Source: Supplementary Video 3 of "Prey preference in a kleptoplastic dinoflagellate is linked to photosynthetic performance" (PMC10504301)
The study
D. capensis is a kleptoplastic dinoflagellate: it ingests the contents of diatoms and keeps their organelles, including plastids, for a limited time. The authors test which diatom species it can use, whether it selects among them before ingestion, and how the diatoms' photosynthesis works before and after ingestion.

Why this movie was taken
It is part of a feeding-behaviour test in which single cells or clumps of different diatoms were added to starved dinoflagellates. Here a single cell of Nitzschia inconspicua (strain IRTA-CC-1, from the D. capensis type locality; red arrow at the start) was added to a D. capensis culture kept for three weeks without free-living diatoms. It is a transmitted-light view with one panel and no fluorescent marker. Cultures were watched for 3 h or until feeding attacks were seen; the camera limited each recording to 15 min at most. The test was repeated 5 times. Frame interval and scale are not given. The faint tube-like shapes in the background are not identified in the paper.

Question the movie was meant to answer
How do starved D. capensis cells behave when a single N. inconspicua cell is present?

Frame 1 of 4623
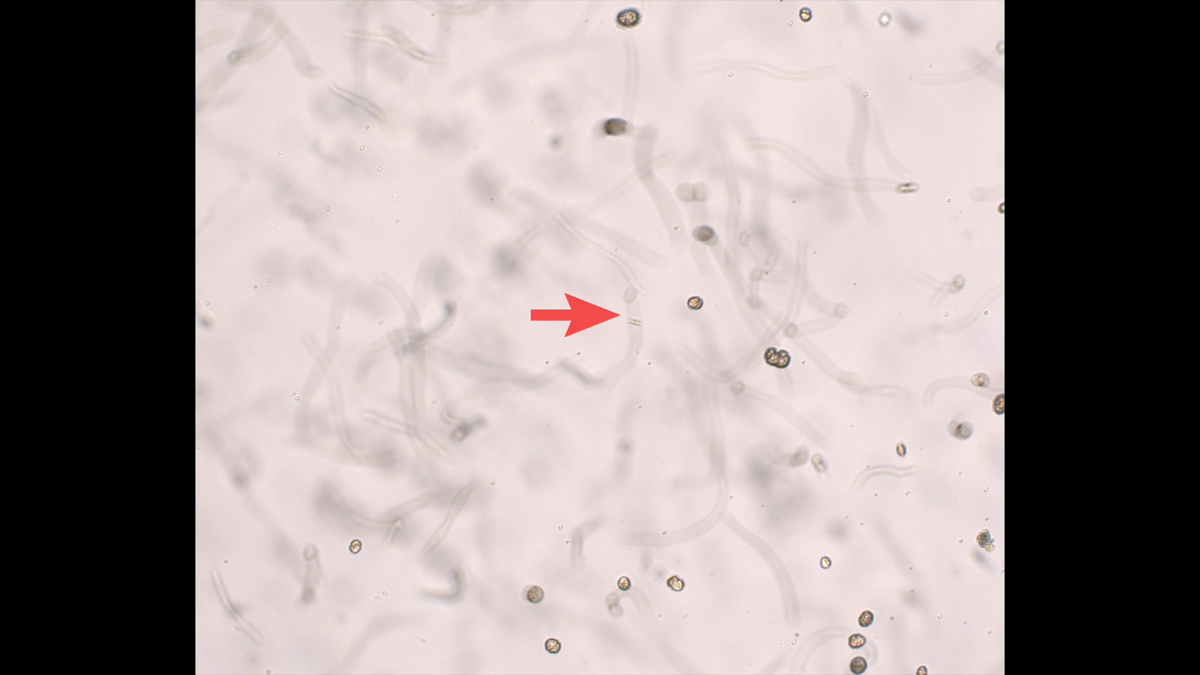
Starved predators share the dish with one potential plastid donor, and no attack has begun. The rounded, dense cells are probably *Durinskia capensis*, some in focus near the bottom and others above or below the focal plane. The arrowed *Nitzschia inconspicua* is a far smaller, slender pennate diatom whose paired bright edges are probably its silica walls refracting light. No dinoflagellate touches it; the nearest sharply focused one is several diatom lengths away.

*D. capensis* swims with two flagella, takes in diatom contents and keeps the plastids along with other organelles. Because these are only temporary, it must find new diatoms to go on photosynthesising. Many predatory dinoflagellates find prey by dissolved chemical cues, then probe it and feed through an extensible tube, the peduncle; whether that happens here is what to watch for. Three weeks without free-living diatoms should have raised the demand for prey, yet many cells still have golden-brown contents, which suggests they retain plastids, though this view cannot show whether those work.

The test is whether one small diatom is enough to draw and hold these cells. One doublet could be a dividing cell or two cells in contact. A single frame cannot tell swimming cells from resting ones, and the faint tubes remain unidentified.

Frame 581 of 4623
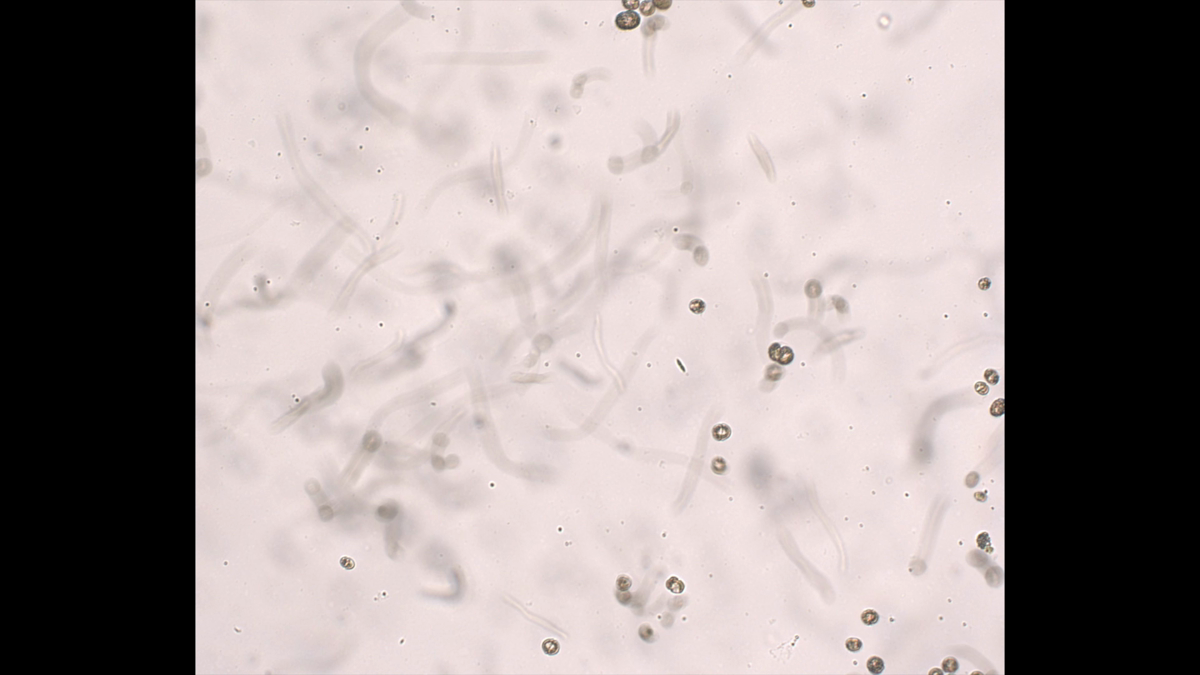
Many of the predators are actively swimming, but none has visibly seized the diatom. Most of the faint tubes are probably swimming trails recorded during the exposure: they are about one cell wide, often end in a rounded body and take new courses each time. The few blurred shapes that never move also appear at the same places in the companion movie of another dish, so they belong to the optics and not to the culture.

*N. inconspicua* moves in two different ways. Early on it blurs and jumps more than two of its lengths, not along its axis, while swimmers hook and cross beside it; it was probably still loose and was carried or knocked. It then rests, is abruptly turned by about a third of a right angle as trails cross it, and afterwards travels steadily for about four lengths in an arc, its long axis staying on its path. That second phase fits raphe gliding, since nearby settled dinoflagellates barely move.

Swimmers touch or almost touch the diatom several times, once with a body against its flank, yet each soon leaves. Other dinoflagellates settle a few lengths away, and the doublet stays joined.

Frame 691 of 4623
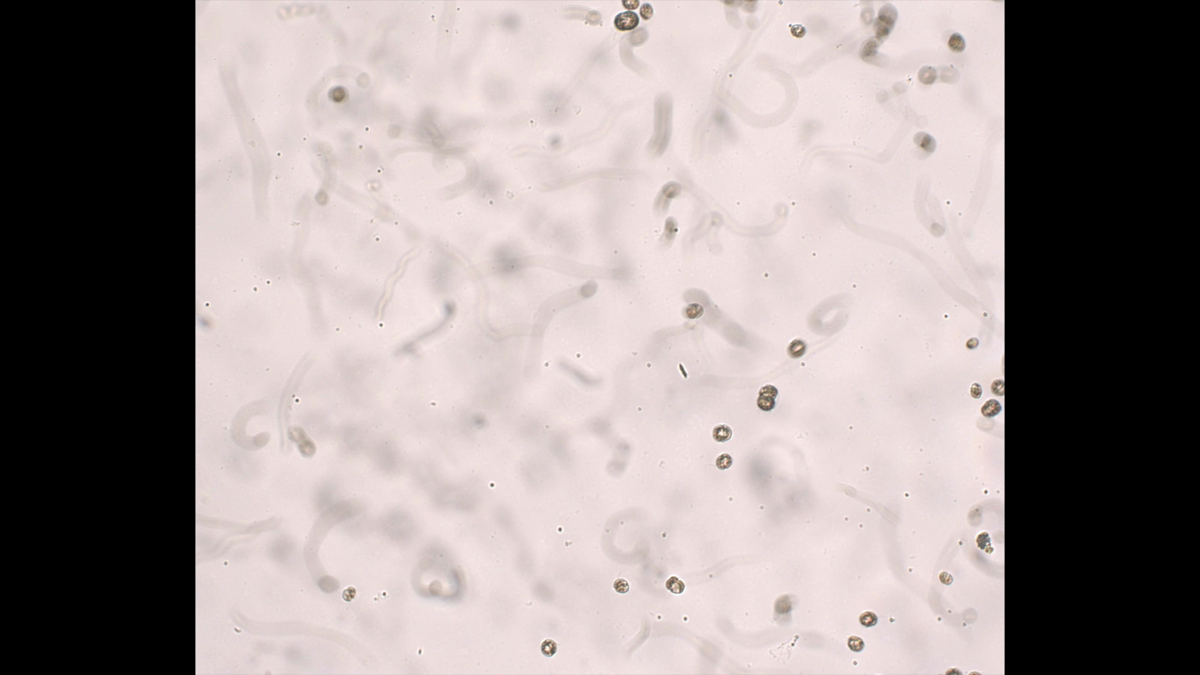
A brief disturbance sweeps the predators aside without dislodging the diatom, and no feeding attack begins. Midway through, the curved swimming trails give way to faint parallel streaks, and most settled *D. capensis* blur together or vanish from focus, which points to a surge of water or a jolt to the dish. Some blurred cells were probably lifted off the bottom. By the end, many are sharp again and curved trails have returned, so swimming resumes quickly. Whether the swimmers also halted in response to the shock, as some dinoflagellates do, cannot be told.

The *N. inconspicua* cell first glides the last half length of its arc and comes to a halt shortly before the surge. It then stays sharp and in place while the dinoflagellates around it are displaced, so it is probably held to the bottom by raphe mucilage. A cell anchored this firmly is unlikely to have been carried along its earlier arc by swimmers' wakes.

Before the surge, several swimmers clustered briefly around the doublet and then mostly dispersed, while others passed close to the diatom without staying. Encounters alone are not yet leading to capture.

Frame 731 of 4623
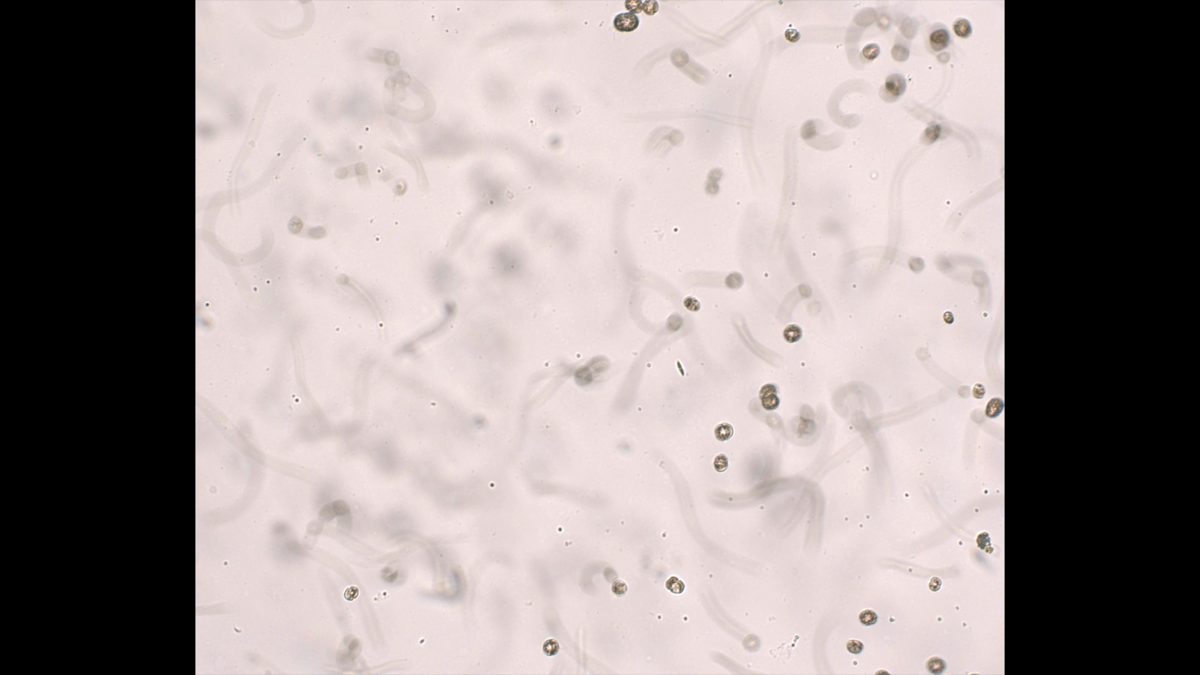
The starved *D. capensis* are swimming at full activity again after the surge, yet they spend more time around one another than around the diatom. Swimmers crowd the doublet and the two settled cells nearest to it, then mostly move off, leaving those cells in place. Farther away, a looser group lasts through most of the interval, although its members keep shifting.

Slow, tightly curved paths with repeated close approaches would fit probing of neighbours, mating behaviour or a local chemical cue. These frames cannot separate those options, and no feeding tube or transfer of cell contents is visible.

The *N. inconspicua* cell stays intact and backs about a third of its length along the track it had just made, then stops again. A small axial step backwards is what a reversed raphe motor would give, though it follows the surge closely enough that a connection cannot be excluded. A swimmer comes within two to three diatom lengths midway through, but no dinoflagellate is attached at the end. Proximity alone still does not trigger an attack; the predators may not be detecting this cell, or may not be responding to it.

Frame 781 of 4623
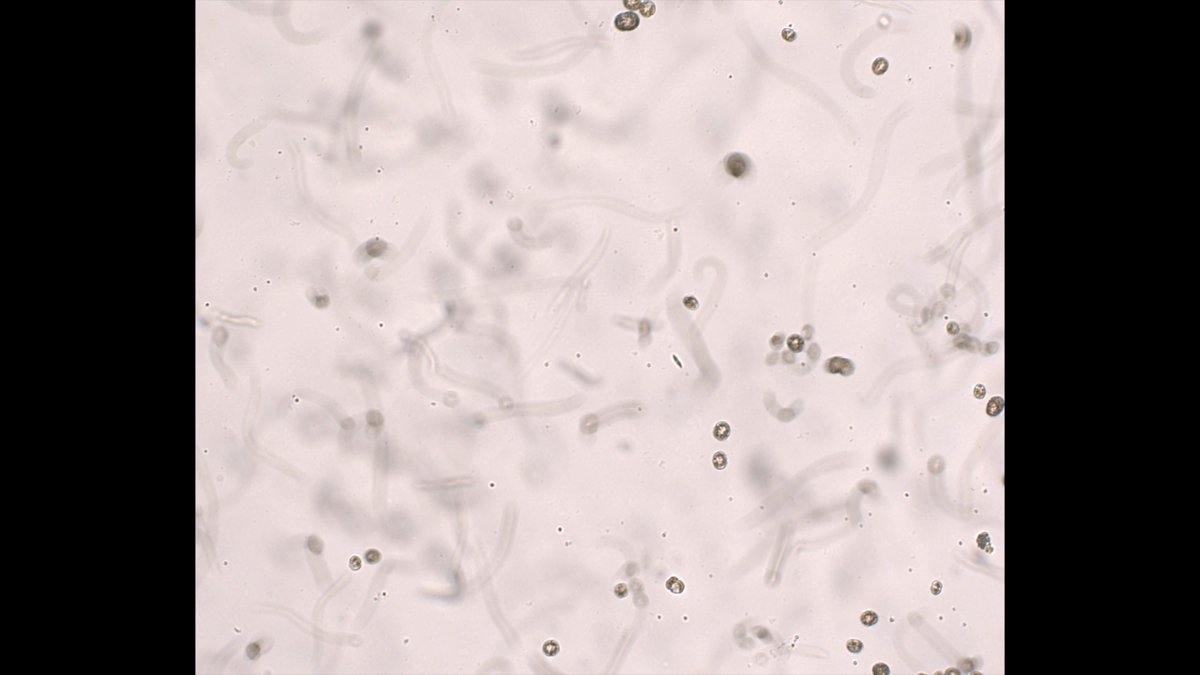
The predators now concentrate on one rounded cell and its paired neighbour, while the diatom stays ungrasped. Swimmers first collect around the doublet, then by the end form a loose ring around the neighbouring cell after a pair, probably the same one, has moved off to its side. The ring holds about five pale bodies, though a fast circling cell could be recorded more than once.

The doublet turns and travels while still joined, so it is probably a motile pair rather than settled cells, which revises my earlier remark that it stayed in place. It could be a late division or two gametes joined in mating; nothing here separates these. Crowding around a dense cell could also mean a local chemical lure, such as leakage from a damaged cell, but the central cell looks whole and no feeding tube is seen.

*N. inconspicua* remains intact and backs a further half length along its earlier arc, its axis swinging back by the small angle that retracing requires. This makes a true reversal of gliding more likely than a nudge. Swimmers pass within about a diatom length or two and continue on, so close passage has still not led to capture.

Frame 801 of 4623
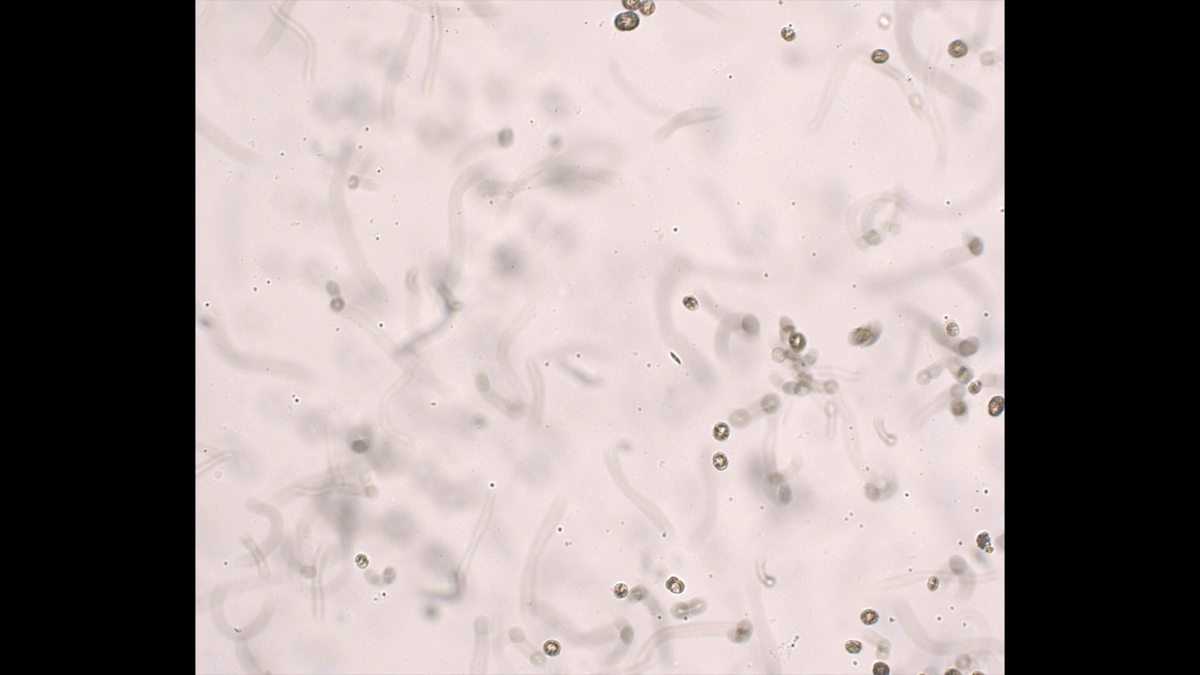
The starved *D. capensis* keep gathering beside the dense central cell, but the gathering is not stable. The ring breaks up midway, leaving only a few swimmers nearby, and by the end a looser crowd has re-formed, mostly on one side of that cell. The cell itself blurs briefly while the ring is thin, so it may rock, be nudged or be overlapped by a swimmer, then is sharp again in nearly the same place. Repeated departure and return fits probing or a weak local cue better than sustained feeding. The paired cells turn and move farther off, apparently still joined.

A similar ring of pale bodies appears briefly elsewhere with no dense cell inside it. This weakens my suggestion that a lure from a central cell is needed; swimmers may circle one another, or one circling cell may be recorded several times.

*N. inconspicua* stays intact and backs by about a quarter of its length along its old track. Two trails run right against it, one across a tip and one along its flank, but neither slows or hooks there, so the predators' attention remains on other cells.

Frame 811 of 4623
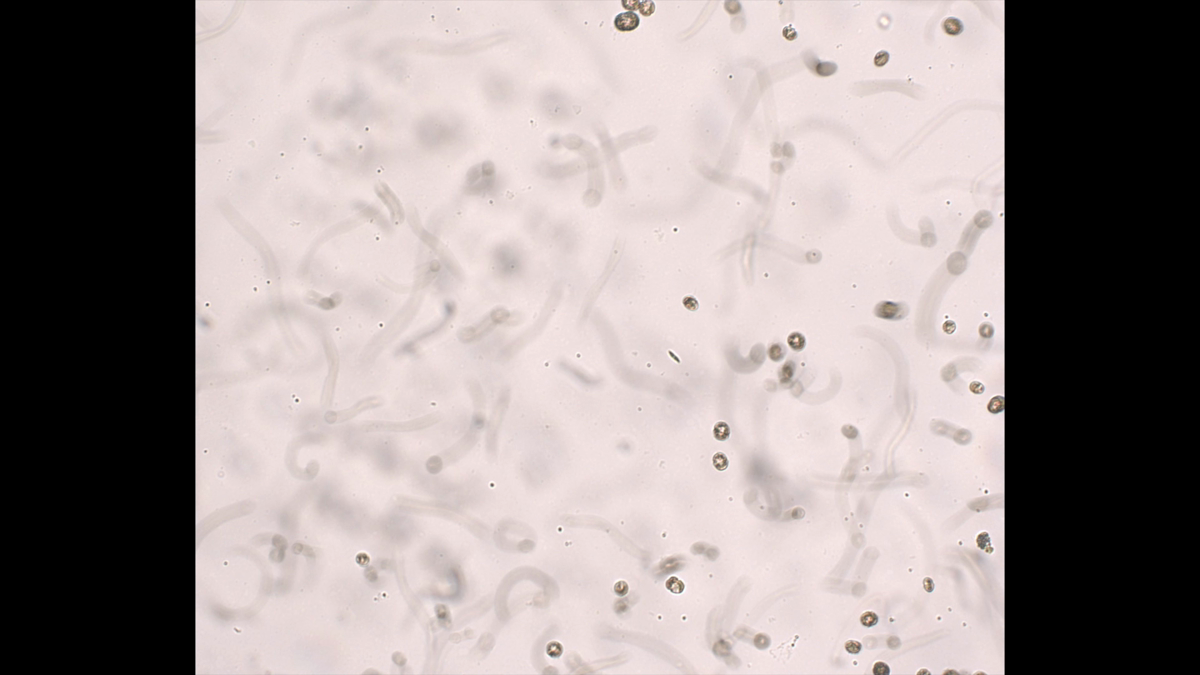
The crowd beside the central cell thins again, but two *D. capensis* now slow almost to a stop next to it. Their rounded bodies and dark contents stand out, whereas the swimmers around them still leave curved trails. One lies almost against the central cell and the other just beyond, blurred as if still turning or overlapped. Slowing this close fits inspection or probing of a neighbour, with mating as an alternative. No feeding tube or transfer of contents is visible, and the central cell keeps its shape and place.

The motile pair moves farther away and turns, still apparently joined, without its former escort. The empty ring seen elsewhere has gone, and a few pale bodies have come together at another spot, so these gatherings form and dissolve quickly, as brief encounters would.

*N. inconspicua* barely moves. A blurred, probably out-of-focus swimmer passes a few diatom lengths away without turning toward it, so there is still no sign of attraction to the prey.

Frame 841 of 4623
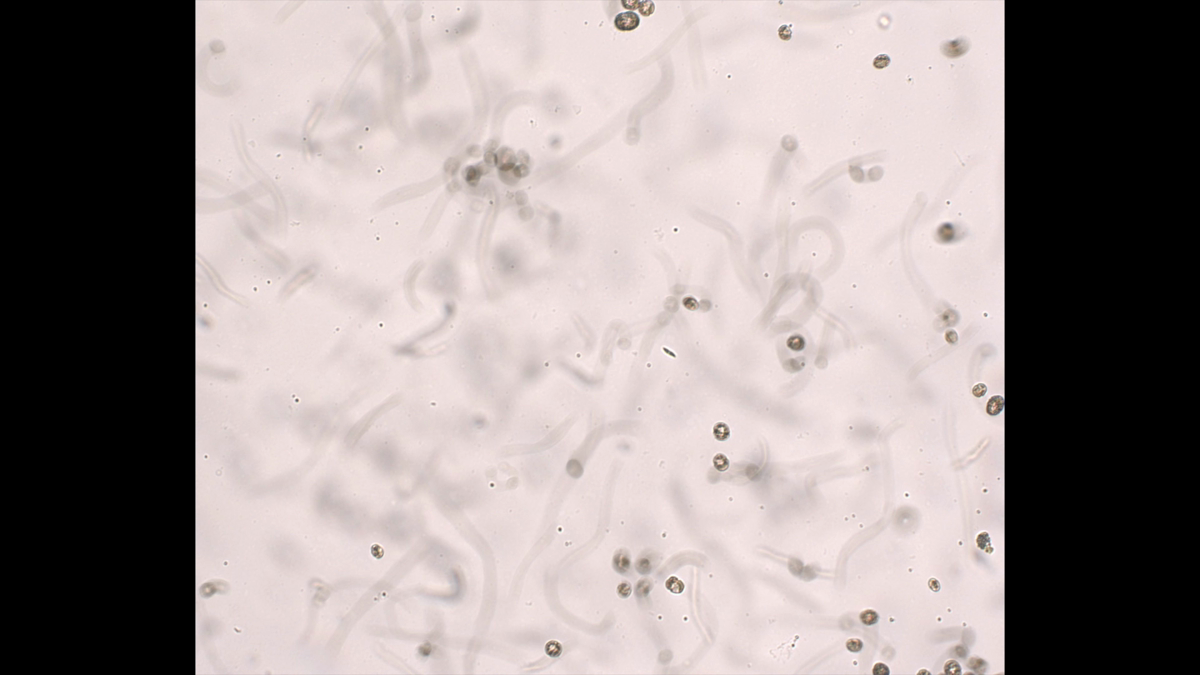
The starved *D. capensis* now form their tightest gathering so far, again away from the diatom. Well to one side of the central cell, a loose handful of swimmers builds into a knot of roughly ten overlapping bodies with trails converging on it, though some may be one cell recorded more than once. Such rapid recruitment fits a short-range cue, such as leakage from a damaged cell, or mutual attraction during mating. No target is recognisable inside, but one could lie out of focus.

The two slowed cells beside the central cell have resumed moving, so that pause was brief; the central cell keeps its place with few visitors.

*N. inconspicua* creeps a fraction of its length roughly along its long axis while nearby settled cells stay put, which favours raphe gliding. A trail passes almost against it early on, and later swimmers collect around its nearest settled neighbour instead. None seizes the diatom, so starvation and close passage still have not produced an attack.

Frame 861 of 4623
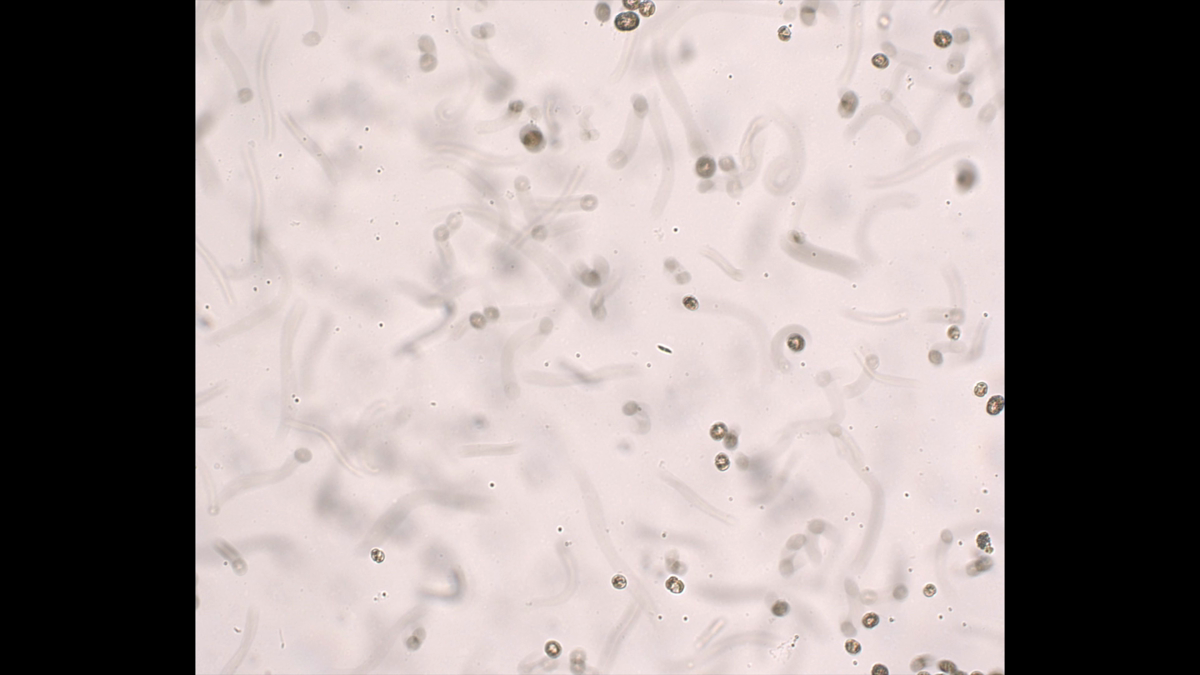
The tight knot of *D. capensis* comes apart within the first part of the interval, so it was a short-lived encounter rather than a lasting feeding swarm. A few bodies linger at the site beside a larger, dark, rounded cell, which then shifts back and forth by about its own diameter with fewer visitors. It may have been the hidden focus of the knot, but I cannot trace it back. Being mobile and intact, it looks more like a live dinoflagellate than a damaged cell, which slightly favours mutual inspection or mating over leakage, though neither is shown.

By the end, two or three pale bodies collect around another dark cell, and a swimmer has stopped against one of the settled pair below the diatom. Contacts among predators therefore keep starting afresh.

*N. inconspicua* turns slightly and creeps a fraction of its length while its settled neighbour stays put, consistent with slow gliding. A trail skirts it midway, but no cell stops there, so it remains uncaptured.

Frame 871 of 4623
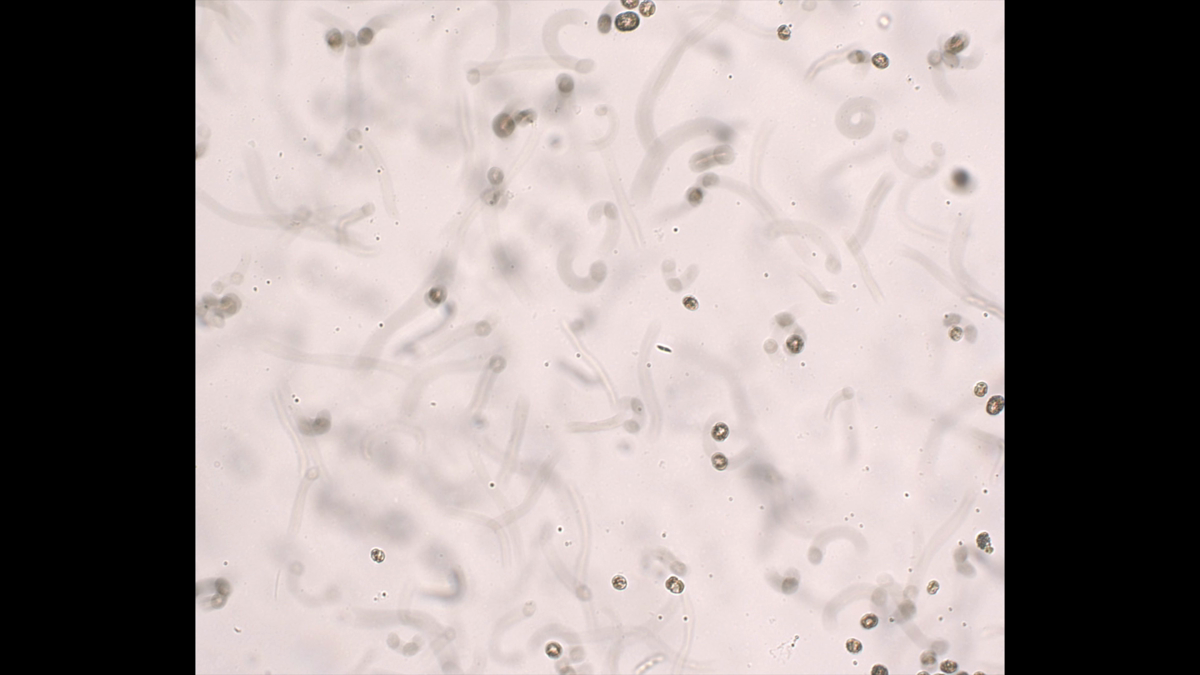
The starved *D. capensis* continue their short contacts with one another and still leave the diatom alone. The dark cell that had attracted visitors by the last frame has probably moved by one or two diameters, with one pale body against it and another close by, so the contact may be travelling with a swimming cell. Two or three pale bodies now sit beside the central cell, while the swimmer at the settled pair has left. This turnover fits inspection or mating attempts better than feeding, which should hold a cell in place for longer.

One swimmer draws a closed ring around nothing, and many trails carry a rounded body at each end. A single cell can therefore appear several times, so my count of roughly ten in the earlier knot was probably too high.

*N. inconspicua* stays intact. It shifts too little in so short an interval to measure a speed, but its axis goes on turning by a few degrees at the rate of the intervals before, so it is probably still gliding rather than paused. A trail passes within about a diatom length without stopping, and swimmers linger only near its settled neighbour.

